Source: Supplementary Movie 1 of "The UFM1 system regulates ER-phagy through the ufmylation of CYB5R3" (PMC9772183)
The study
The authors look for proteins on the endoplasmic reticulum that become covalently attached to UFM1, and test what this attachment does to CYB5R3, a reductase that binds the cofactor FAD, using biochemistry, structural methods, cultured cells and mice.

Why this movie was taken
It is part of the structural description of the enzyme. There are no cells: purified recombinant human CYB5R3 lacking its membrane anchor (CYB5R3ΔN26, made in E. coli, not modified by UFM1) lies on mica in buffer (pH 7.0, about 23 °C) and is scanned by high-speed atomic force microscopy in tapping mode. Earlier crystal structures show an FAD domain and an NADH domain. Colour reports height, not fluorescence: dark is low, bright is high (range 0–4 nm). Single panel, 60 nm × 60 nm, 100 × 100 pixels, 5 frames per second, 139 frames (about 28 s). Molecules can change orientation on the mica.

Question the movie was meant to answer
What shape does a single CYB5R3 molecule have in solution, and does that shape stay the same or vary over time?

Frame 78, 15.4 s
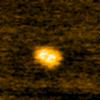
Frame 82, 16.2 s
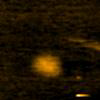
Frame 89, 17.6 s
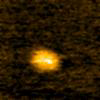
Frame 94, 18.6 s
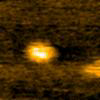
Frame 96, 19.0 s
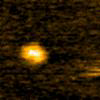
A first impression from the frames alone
The enzyme changes which end stands highest, holds the new pose for seconds, then starts to return. Seen: up to about 14 s the same end is highest in most scans (3.0-3.8, 7.0-8.6, 13.0-14.0 s). A mixed period follows (14.8 s one end, 15.6 s the other, 16.4 s and 17.2 s opposite again). From about 21 to 26.2 s the opposite end is highest in nearly every sampled scan (21.2, 22.0, 22.2, 22.8, 23.6, 24.4, 25.2, 26.2 s). By 26.8 and 27.6 s the height is central or back toward the first end. The outline hardly turns in the plane. Inference: dwells of seconds do not look like random noise between 0.2 s scans, and the late return suggests reversible exchange between two states rather than one-way drift. The states could be two tilts of a rigid enzyme on mica, or two arrangements of the FAD and NADH domains. Domain motions are usually much faster, so a mica-held pose is more likely. Slow drift of the tip or of line levelling is the main instrumental rival.

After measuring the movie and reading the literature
One enzyme molecule slowly changes its higher lobe
In the one recorded CYB5R3 molecule, the lower-right of its two lobes stands higher in 26 of 28 scans between 20.8 and 26.2 seconds but in only 30 of 71 scans before 14 seconds, a slow change beyond scan noise whose cause (small movement on the mica, a domain shift or a change of the tip) is untested.

The decisive test, fitting tilted models of the enzyme to raw heights, could not be run, and no second movie exists. So the cause is untested, and the finding covers one molecule and one excursion.

What is seen is a slow change in which of its two lobes is higher. The lower-right lobe is higher in 30 of 71 scans up to 14 s, but in 26 of 28 from 20.8 to 26.2 s. The mean difference goes from -3.6 to +24.6 luminance units, a change of roughly 0.3 nm. Shuffled records never give so large a six-second excursion. It survives other alignments and plane subtraction.

Several results limit the first reading. The early phase is mixed by lobe height, although half-molecule averages favour the upper-left in 56 of 71 scans. The change is mostly one lobe dropping. A continuous slow wander fitted to the record makes such an excursion in 9.5% of simulations, so a separate, held pose is not required. Values are not bimodal, and a two-state model does worse than drift or wander, though the best stepwise fit includes a return. That return rests on seven scans, and width, area and mean height change with it, with a streak in frame 133. A tip change could explain it.

The most likely cause is a small re-settling of the whole molecule on mica, about 45%. A small turn of the outline supports this. Against it, a crude two-sphere model predicts that tilting a level molecule raises one lobe, whereas here one mainly falls. A domain rearrangement remains possible, but lobe spacing does not change (3.55 vs 3.33 nm, p=0.62). A tip change is about 20% likely: most edge and background measures are steady at 20.8 s, but two edge slopes are suggestive. The weakening dark trail beside the molecule tracks the change in block averages, yet early scans with an equally weak trail do not show it.

The source paper pools lobe distances, plots no lobe height against time, and already says molecules change orientation on mica. Correlated orientations between scans are established in PMC9833559. What remains new is one measured example. Its use is as a caution: slow changes of pose should be checked before lobe distances are pooled as open and closed states.

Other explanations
1. Tip change or contamination (about 20%). FOR: passing particles from 16 s; at 26.4 s width, area and body height all change with the return; streak in frame 133; right edge slope differs early to late (p=0.020) and lower edge slope is borderline at 20.8 s (p=0.051). AGAINST: at 20.8 s width, area, body height, background roughness and the other edge slopes do not change (all p>0.2). No steady second particle serves as control.
2. FAD/NADH domain rearrangement (about 17%). FOR: one lobe moves more than the other, which simple tilt does not predict. AGAINST: two-peak separation early 3.55 nm vs late 3.33 nm (p=0.62) and its correlation with lobe difference is -0.13 (p=0.17) (crude peak finder, 117/139 frames). A purely vertical shift is not excluded. The fraction of frames with two peaks falls from 63/71 to 20/28 (p=0.065).
3. Line levelling or feedback trail (about 7%). FOR: the dark trail weakens from -13.7 to -2.7; nine block means give r=0.82 on the half-molecule metric. AGAINST: frame-level r 0.09; 19 early frames with equally weak trail give -5.8 vs +24.6 late (p=4e-5); after regression -7.1 vs +19.2; background patches r -0.19 to 0.01.
4. Independent scan noise or compression (<3%): rejected by shuffles and background correlation -0.01.
About 8% is left for mixtures or unlisted causes.

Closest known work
Nearest: PMC9772183 (source, opened). Same: this molecule's two lobes, their movement, and a stated change of orientation on mica. Different: lobe distance pooled, no lobe height against time.
PMC9833559 (opened, passages): orientations of stage-bound molecules are correlated between HS-AFM frames; hidden Markov method on simulated taste-receptor images. Left as new: only one measured example, in CYB5R3, with cause unproven.
PMC8323932 (opened, passages): rigid-body fit of structure and tip shape, applied to actin and FlhA_C; the method this case needs, not its result.
PMC8745658 (opened, passages): computed dynamics of cytochrome b5 reductase from 1UMK; no AFM, no seconds-long dwell.
PMC8469568 (opened, passages): AFM of flavin thioredoxin reductase conformers on mica; different enzyme, populations.
No other HS-AFM study of CYB5R3 appeared in the searches.

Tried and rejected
Bimodality: none. In-plane 180 degree flip: residuals remain and outline orientation is kept. Link to lobe spacing: none found. Covariates (position, area, angle, background slope, mean height and others): 26% of variance, late shift remains. Feedback trail: rejected by matched frames. Simple level-to-tilted rigid tilt: fits poorly in a two-sphere model. Distinct pose against slow wander: not distinguished (p=0.095). Odd/even row reliability: uninformative, rows are smoothed (r=0.99). Sign-run length: 14 vs null 95% 12, modest.

